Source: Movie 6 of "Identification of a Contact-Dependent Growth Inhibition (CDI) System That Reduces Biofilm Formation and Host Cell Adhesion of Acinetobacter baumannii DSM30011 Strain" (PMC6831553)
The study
CDI systems deliver the C-terminal domain of a large CdiA protein (CdiA-CT) into neighbouring bacteria; a matching CdiI protein gives immunity. The authors produce the CdiA-CT domains of two such systems inside Escherichia coli and use live-cell microscopy to ask how each acts.

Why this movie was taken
It follows E. coli MG1655 after induction of CdiA1-CT, which has no known conserved domain, without its immunity protein CdiI1. The companion Movie 8 adds CdiI1. Green is RecA-GFP, made alongside wild-type RecA, both from chromosomal recA promoters; RecA is reported to assemble into large intracellular structures in response to DNA lesions. The grey background is probably phase contrast. Single panel. Cells are in a microfluidic chamber at 37°C, with 1% arabinose in the medium to induce CdiA1-CT. One frame every 10 min; the printed clock runs from 0 to 190 min. Scale bar 5 µm. Identification rests on file number and the green label.

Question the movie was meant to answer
What happens to RecA-GFP distribution, and to the cells' size, growth and division, over time after CdiA1-CT induction?

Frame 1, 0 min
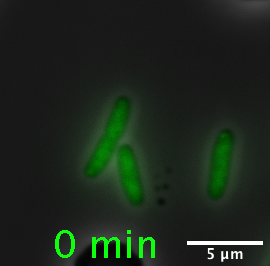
These E. coli cells carry their own DNA-damage sensor. Undamaged cells hold RecA as a dispersed pool and in DNA-free storage bodies, often at the poles (PMC6363387); when a break or stalled fork exposes single-stranded DNA, RecA polymerises on it, drives homologous recombination and stimulates LexA self-cleavage. That switches on the SOS genes, including recA itself and the division inhibitor SulA, which blocks FtsZ. RecA-GFP, made alongside wild-type RecA, therefore reports on damage in two ways: by assembling into larger structures, although a compact polar focus may be only storage, and, because its promoter is recA's, probably by brightening. Arabinose now drives CdiA1-CT inside the cells without CdiI1, so the toxin meets no immunity. If it injures DNA, directly or indirectly, RecA should assemble and cells may keep elongating without dividing; a toxin hitting the envelope or translation would more likely arrest growth without RecA structures.

At the start the cells look undamaged. RecA-GFP fills all three fairly evenly, with no distinct focus or filament, as expected of a mostly unassembled pool. They are regular rods about 4 to 5.5 µm long, and the longest narrows and bends slightly at midcell, probably a division septum forming. So the division machinery seems to be working, and any toxin already made has had no visible effect.

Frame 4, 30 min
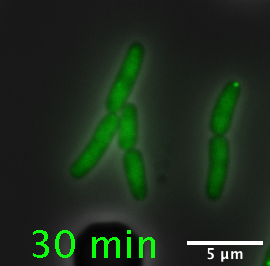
The cells are still growing and dividing: all three rods have become paired daughters, and their combined length has risen by roughly three quarters, implying a doubling time just under 40 min. The midcell constriction in the longest rod was indeed a septum, since it had split by 10 min; the other two followed. So there is no division block yet, and any toxin made so far has not stopped envelope synthesis or translation.

One daughter of the isolated cell, however, assembled a bright, irregular RecA structure near its new pole at 20 min. By 30 min it had gone, leaving a compact focus at the opposite, old pole. The first was probably RecA loaded on single-stranded DNA during repair; its loss could mean the lesion was resolved. The polar focus is probably stored RecA: in E. coli recovering from UV damage, storage bodies re-form near the poles (PMC6363387). Spontaneous lesions also recruit RecA, although an engineered replication-dependent break gave a small central focus lasting only minutes (PMC6028544), so this large structure may reflect a different lesion. One cell cannot yet implicate CdiA1-CT. The other daughters keep mostly dispersed RecA, without clear brightening.

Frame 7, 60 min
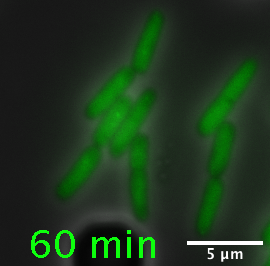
The cells still grow and divide at an undisturbed pace, so CdiA1-CT has not yet tipped them into a lasting damage response. Three of the six cells completed division by 50 min, giving nine, and combined length rose about 65%, again a doubling time near 40 min. The two longest cells, about 5.5 µm, show division constrictions or septa at midcell. Effective SulA inhibition of FtsZ is therefore unlikely.

RecA assembles more often than before, but briefly. The earlier polar focus faded by 40 min and was lost by 50, consistent with a store that disperses. At 50 min one new daughter held a compact focus near its older pole and a neighbour an irregular cluster; ten minutes later the focus was gone and the cluster had shrunk to a faint spot, though that cell looks slightly out of focus. Probably these are small lesions being repaired; routine replication accidents or early toxin action could both cause them. The remaining RecA-GFP stays dispersed, without clear brightening across the lineage.

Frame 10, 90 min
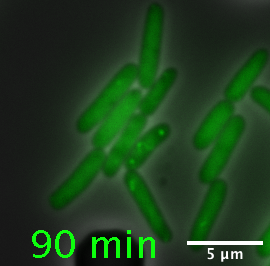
CdiA1-CT-producing cells now show more pronounced RecA assembly while still growing and dividing, though growth may be slowing. In one newborn of a 60 to 70 min division, RecA condensed at the old pole by 80 min. By 90 min it also formed a focus near the new pole and irregular clusters between, against a darker cytoplasm, so dispersed RecA was probably recruited. Its sister carries an elongated assembly near their shared new pole, perhaps reflecting damage that preceded their separation. Elsewhere assembly still reverses: structures in three cells at 70 min had mostly dispersed ten minutes later, and one of these lineages shows a weaker spot again at 90 min.

Three of nine cells divided, giving twelve, so FtsZ still works. Combined length rose only about 40%, versus about 70% before. Three cells of 5.5 to 6 µm have no obvious constriction, but earlier cells divided at about that length, so this is not yet a clear delay. RecA-GFP has not clearly brightened overall. Recurrent lesions fit the clusters, but their cause is open: in the companion movie with CdiI1, cells also form RecA foci at 70 to 90 min, so toxin attack cannot be inferred from foci alone.

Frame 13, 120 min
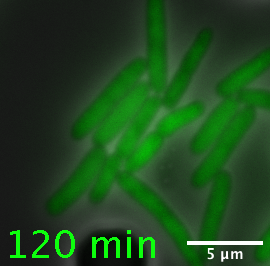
CdiA1-CT-producing cells still assemble and disperse RecA, but growth is becoming uneven and division lags in several. The cell with most RecA assemblies recovered: its clusters and polar foci dispersed by 110 min as midcell constricted, and by 120 min it had two daughters with the brightest diffuse RecA-GFP in the field. That fits recA induction through SOS followed by release from repaired DNA; assembly did not commit this lineage to arrest.

Its sister also lost its elongated structure, but stretched from about 5 to roughly 8 µm without a clear septum. Two others now exceed 6 µm undivided, so SulA may be delaying FtsZ, though a toxin effect independent of SOS is possible. Only two of the tracked cells divided, one apparently unequally. Some cells lengthened about 60%, others only about 10 to 25%.

New assemblies remain brief: paired streaks at one pole and another cell's polar focus at 110 min were gone ten minutes later. Their recurrence across lineages shows that RecA assembles often here, but not that CdiA1-CT is the cause: with CdiI1 present, E. coli in the companion movie also go from foci at 80 to 90 min to RecA-rich cells by 100 to 120 min.

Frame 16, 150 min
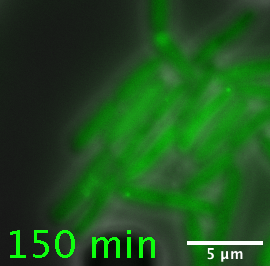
RecA now gathers into large polar masses in several cells, yet FtsZ still works and division delays ended: the long sister, already split by 130 min, and the two other cells that had passed 6 µm all appear to have divided by 140 min. SulA-mediated delay therefore amounts at most to a transient, weak block.

At 140 min two cells hold large masses. In one daughter of the long cell the mass forms near its new pole, leaving the cytoplasm darker. In an upper-right cell, a cluster seen at 130 min is followed by a mass near one pole. By 150 min both masses had gone and dispersed RecA had recovered; the first cell kept a small focus at its older pole. This repeats the 20 to 30 min sequence and suggests fast repair, with the residue perhaps stored RecA. The daughter below the vertical rod differs: a smaller polar assembly at 140 min is still there at 150 min. A streak in one RecA-rich daughter also dispersed. In the lower-left cell a spot at 130 min faded, then an irregular cluster formed, suggesting unresolved or repeated damage, while that cell lengthened little. The two RecA-rich daughters each grew about 50%.

Focus is poor at 150 min, so faint foci may be missed, but one mass remains visible.

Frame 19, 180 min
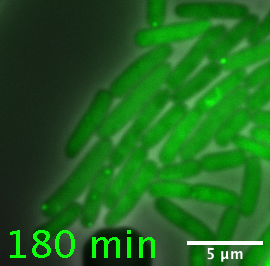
CdiA1-CT-producing cells now assemble RecA in several lineages at once, yet most keep growing and some still divide. The cell beneath the vertical rod, which has carried a polar assembly since 140 min, has by 160 min a large bright polar mass and a focus at its other pole. Ten minutes later the mass had gone and the cytoplasm was brighter; by 180 min the focus had gone too. From 150 to 180 min this cell lengthened from about 4 to 5 µm while its total RecA-GFP rose about 60%, so new RecA was made, not only released. That points to SOS induction, with repair taking 20 to 30 min here.

In the lower-left cell the cluster became a small ring at 160 min and a wider, fainter one at 170 min; by 180 min it had gone, leaving spots near the outer pole, so the lesion may have been repaired. That cell remains undivided at about 6.5 µm, suggesting delay. One RecA-rich cell assembled a cluster near midcell at 170 min and divided with it; the upper daughter now holds a bright crescent, so division can proceed despite apparent damage. The upper-right cell that held a large mass at 140 min shows a compact focus at that same pole from 160 to 180 min, probably stored RecA.

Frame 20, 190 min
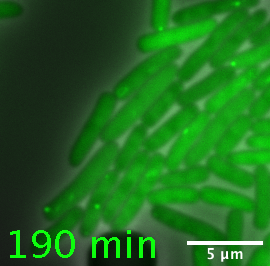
CdiA1-CT-producing cells end the movie still turning RecA over while growth and division continue. The bright crescent in the RecA-rich upper daughter has gone within ten minutes, leaving strong diffuse RecA-GFP with faint spots near its far pole, consistent with repair and filament release. Its sister has gained a focus, and a cell at the colony edge a small polar ring. Not every assembly turns over: one upper-right cell has kept a compact polar focus since 160 min, which fits storage better than an open lesion. The cell below the vertical rod, its polar mass long gone, is now among the brightest; its total RecA-GFP has nearly doubled since 150 min while it lengthened about 30%. An edge cell without visible assemblies has stayed level. Brightening therefore follows assembly, as expected if SOS drives recA.

One long cell has split into two, so FtsZ still works. The lower-left cell keeps polar spots and remains undivided at about 6.5 µm, and another approaches 7 µm, so some cells may have a mild division delay, possibly through SulA.

Overall, the cells show recurrent, mostly reversible RecA assembly without general filamentation. The movie alone cannot say whether CdiA1-CT damages DNA.

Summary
RecA polymerises on single-stranded DNA exposed by breaks or stalled forks, drives repair and triggers SOS, which raises RecA and can block FtsZ through SulA. RecA-GFP can therefore report damage by assembling and, less directly, by brightening, although compact polar foci can be DNA-free stores (PMC6363387). At 0 min it was dispersed in three regular rods. Growth and division continued to 60 min, doubling in just under 40 min, while single cells formed brief assemblies at 20 and 50 min. Growth then appeared slower. By 90 min one newborn held RecA at both poles and between; it recovered and divided into the brightest daughters at 120 min. Its sister reached about 8 µm, then divided. At 140 min two cells held large polar masses that had gone by 150 min; a third polar assembly lasted from 140 to 160 min, and that cell then nearly doubled its RecA-GFP by 190 min. Most assemblies dispersed within 10 to 20 min, but one polar focus lasted from 160 to 190 min. The lower-left cell stayed undivided at about 6.5 µm. The cells never filamented generally.

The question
After induction, RecA-GFP shifts from wholly dispersed (0 min) to intermittent foci, clusters, masses and rings, mostly reversible, and cells that assembled RecA tend to brighten afterwards (120, 190 min). Cells keep growing and dividing: three rods become a crowded colony by 190 min. Some reach 6.5 to 8 µm with delayed division, and growth becomes uneven after 60 min. Crowding, defocus at 150 min and cells leaving the field limit counts and rates, and more cells mean more chances to see foci.

The companion movies matter here. With CdiI1 present (Movie 8), cells also form foci at 70 to 90 min, then brighten and divide. With CdiA2-CT (Movie 3), by contrast, RecA forms long structures that persist to 190 min in cells that largely stop dividing. So the changes seen with CdiA1-CT are not clearly toxin effects, and resemble the immune control more than the persistent CdiA2-CT response. One field per condition cannot exclude a weak effect.

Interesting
Large RecA assemblies gave way to compact polar foci (20 to 30 and 140 to 160 min). In cells recovering from UV, RecA storage bodies re-form near the poles once repair ends (PMC6363387), so these foci may be storage. The sequence is fairly certain, the meaning is not. Faster imaging with a probe for RecA on single-stranded DNA, or labelled SSB and nucleoid, would separate the two.

Neighbours diverged: cells that formed large assemblies became RecA-rich, while an edge cell without visible ones stayed level. This fits SOS induction in single cells. Since it also happens with CdiI1, the trigger may be culture or imaging conditions rather than toxin. Confidence is moderate, as focus and crowding affect brightness. A sulA promoter reporter and an uninduced control in the same chamber would test it.

Division proceeded in lineages with obvious RecA assemblies, yet the lower-left cell stayed undivided after its ring dispersed. SOS may usually stay below the level needed for a SulA block. Confidence is low, from few cells. Compare division times in sulA-deleted and lexA-noncleavable strains, with and without CdiI1.

